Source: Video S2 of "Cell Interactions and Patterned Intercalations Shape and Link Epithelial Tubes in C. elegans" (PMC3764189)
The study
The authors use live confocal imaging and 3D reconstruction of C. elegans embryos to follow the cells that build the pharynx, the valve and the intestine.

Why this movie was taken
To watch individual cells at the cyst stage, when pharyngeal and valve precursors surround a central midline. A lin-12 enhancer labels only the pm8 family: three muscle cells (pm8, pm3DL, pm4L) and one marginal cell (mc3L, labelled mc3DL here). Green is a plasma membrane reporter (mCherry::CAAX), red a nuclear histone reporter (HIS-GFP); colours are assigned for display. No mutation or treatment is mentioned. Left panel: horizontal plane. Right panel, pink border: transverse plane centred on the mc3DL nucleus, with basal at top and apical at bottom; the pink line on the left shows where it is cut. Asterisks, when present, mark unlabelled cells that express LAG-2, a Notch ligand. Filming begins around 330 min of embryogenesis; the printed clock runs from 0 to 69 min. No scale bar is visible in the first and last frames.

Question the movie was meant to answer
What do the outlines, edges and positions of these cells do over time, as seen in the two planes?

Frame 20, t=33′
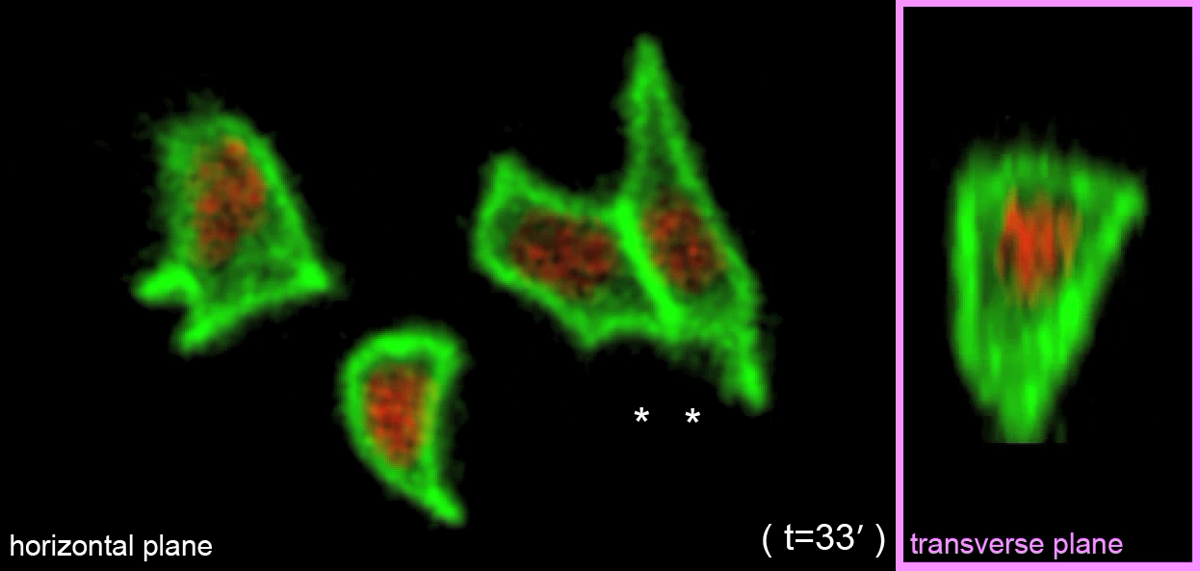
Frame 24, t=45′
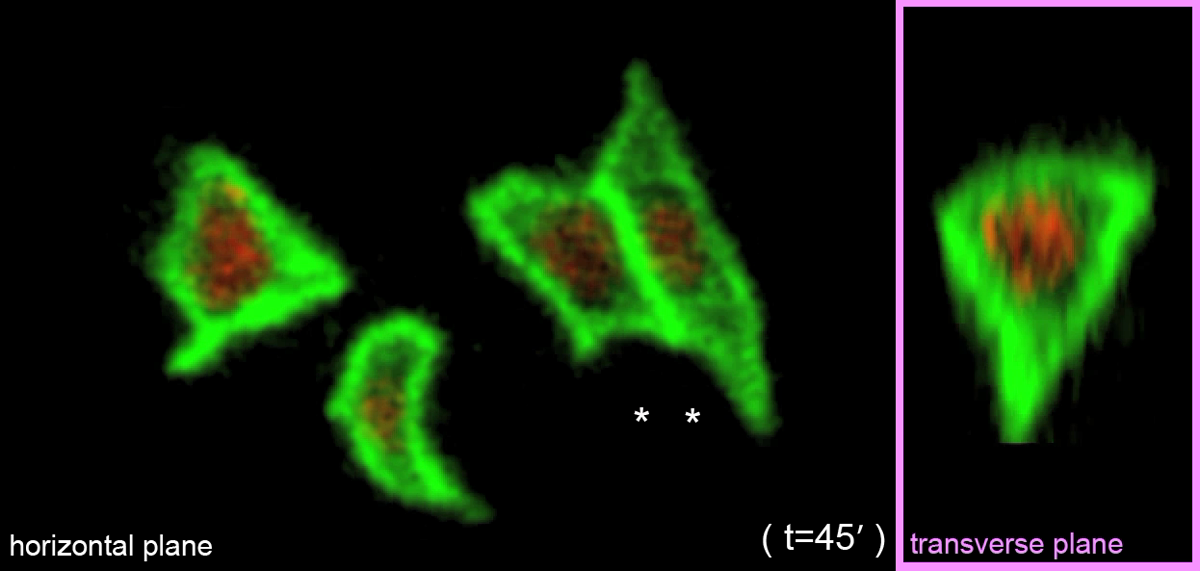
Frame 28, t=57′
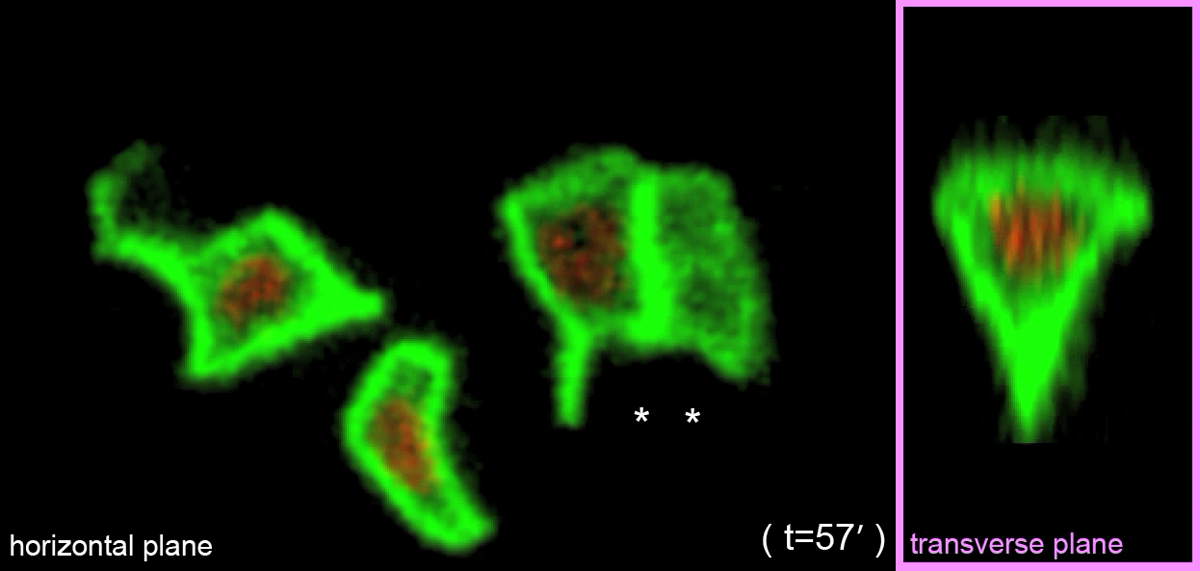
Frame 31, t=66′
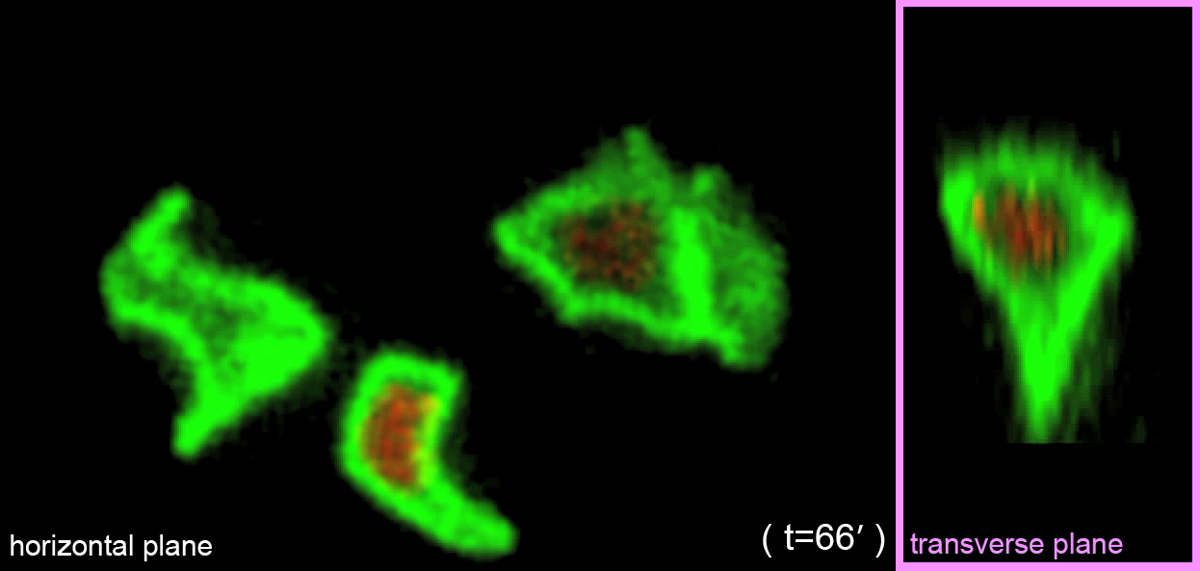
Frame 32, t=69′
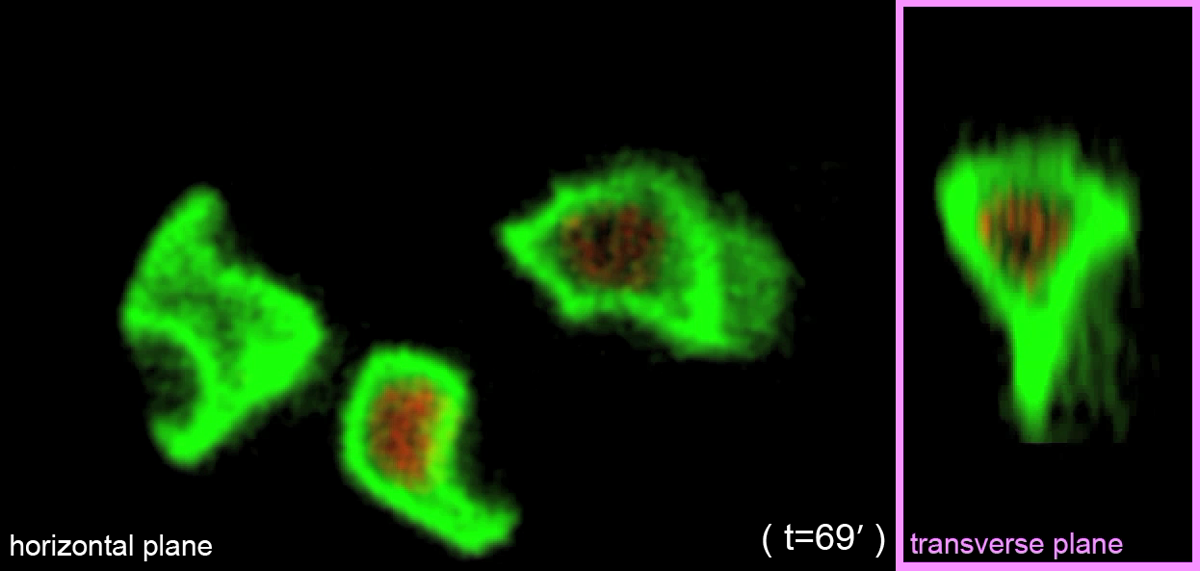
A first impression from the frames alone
Two family cells straddle the LAG-2 cells with a pair of processes, then lose them within about the same ten minutes. Frames: mc3DL's finger is out at 36′, a stub at 39′, partly out at 42′, a stub at 45′, and out in every view from 48′ to 57′. The partner's process flanks the LAG-2 cells on the other side over much of that time and shortens mostly by 57′. mc3DL's finger is gone at 60′. The finger keeps nearly the same place each time it re-forms, which suggests a fixed path between neighbours rather than random probing. Inference: probing followed by a held phase could carry a timed Notch contact, or the processes could simply fill the cleft around the LAG-2 cells. No contact or signalling is reported, and the LAG-2 cells are unmarked after 57′.

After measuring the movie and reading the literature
Two sister cells' protrusions flank a signalling-cell site
In one worm embryo, one pharyngeal cell puts out a finger that comes and goes and then stays in view for four successive time points, while its sister pm8 has a process on the other side of a site marked for Notch-signal-sending cells; the paper already describes such probing, and whether the two processes really withdraw, or just leave the imaged plane, cannot be told.

What cannot be tested comes first: the movie shows no LAG-2 cell membranes and no adjacent horizontal planes, so neither contact nor true withdrawal can be established. Everything below is one embryo.

Early in pharynx formation, wedge-shaped cells push thin lamellipodia between neighbours. The cells here are the sisters mc3L (mc3DL in the movie) and pm8, the 'partner', identified by position in Fig 6B.

The finger is real. It is a stub at 27', nearly absent at 30-33', full at 36', shorter at 39-45', and long in 4 of 4 frames from 48' to 57' (74-87 px). It is absent in 4 of 4 frames from 60', even at high gain. pm8's process is 58 px by 30', about 95 px at 45-48', and 30 px at 57'. So the pair overlaps for about 20 minutes but does not end together: pm8's half shortens first and leaves a corner. The finger's corner drifts by 25 px.

Three results weaken the first reading. The asterisks are fixed in 11 of 11 frames, so they mark a region, not tracked cells. pm8's nucleus and upper spike leave the view from 48' to 54'. And pm3DL's nucleus leaves between 57' and 60' (4729 to 207 px), in the very step in which the finger is lost; against a simple plane shift, the nuclei of mc3DL and pm4L do not change. The view therefore changed for two of four cells. I put true retraction of the finger at about even.

The paper covers most of this. All pm8-family cells make dynamic lamellipodia. Fig 6B at 375' draws the same flanking pair in what looks like another embryo; Fig S3B shows pm8's process without an mc3L finger. The pair thus appears in 1 of 2 informative still sequences. Fig 8B also places pm8's later process along pm7L. The Discussion already says early pm8 lamellipodia extend repeatedly onto a ligand-expressing cell, role unknown.

For mc3DL the Notch reading is weak: the authors state that mc3L does not undergo Notch signaling, and that signaling starts shortly after pm8's birth, before morphogenesis. Normal pm8 wrapping in lag-1 mutants does not test these probes either way.

The best reading is ordinary probing along muscle borders, with an end blurred by a change of view. What remains unreported is small: a probe-then-hold time course of one mc3L finger. Full 3D stacks with neighbour membranes labelled, from 45' to 65' in several embryos, would settle whether it is reproducible and whether it withdraws.

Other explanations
1. Held Notch contact by mc3DL: about 0.03. For: the lin-12 enhancer is active in it and the LAG-2 mark is beside it. Against: the paper states mc3L and mc3R do not undergo Notch signaling, and that signaling starts shortly after pm8's birth, before morphogenesis. Test missing: activity sensor, LAG-2 removal.
2. Notch contact by pm8's process: about 0.1. For: authors saw early pm8 lamellipodia extend repeatedly onto a ligand-expressing cell. Against: they do not know whether it contributes; contact not visible here. Normal pm8 wrapping in lag-1 tests later wrapping, not these probes.
3. pm8's process is a forerunner of its ventral wrapping: about 0.4 for the pm8 half; compatible with the best explanation. For: Figs S3B and 8B. Against: it shortens here at 57' and the text puts wrapping extension at 400-410'.
4. Apparent loss of the finger is only a plane change: about 0.4. For: pm3DL nucleus lost in the same step. Against: mc3DL and pm4L nuclei unchanged.
5. The finger's earlier presence is an artefact: about 0.03. Against: agreement across thresholds and 4 of 4 successive frames.
6. Passive filling of a cleft: about 0.2; not separable without neighbour membranes.

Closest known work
Nearest: PMC3764189 (the source, opened): same cells, same processes, repeated pm8 contact with a ligand cell. What is left as new is only the timing of mc3L's finger in one embryo. PMC4817974 (opened, passages): thin lateral protrusions lead intestinal intercalation in the same embryo; no Notch-contact role given. PMC6584357 (opened, passages): paired transient Delta-bearing protrusions of zebrafish spinal neurons, lasting hours, with Notch reporter evidence; here receptor-side cells, minutes, no reporter. PMC11789279 and PMC3104346: search abstracts only. The 2008 pm8 Notch paper (reference 22) was not read: a guessed id was not in the open collection and searches did not return it.

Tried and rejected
Gain or bleaching as cause of the loss: rejected. Threshold dependence: rejected. Opening-based finger areas were inconsistent because the base was absorbed; replaced by contour drop. View-change test added on all four nuclei: mixed, 2 leave and 2 stay, so retraction was downgraded. Transverse check at 60'/63': not possible, as the 63' panel repeats 60'. Other movies as replicates: not usable.

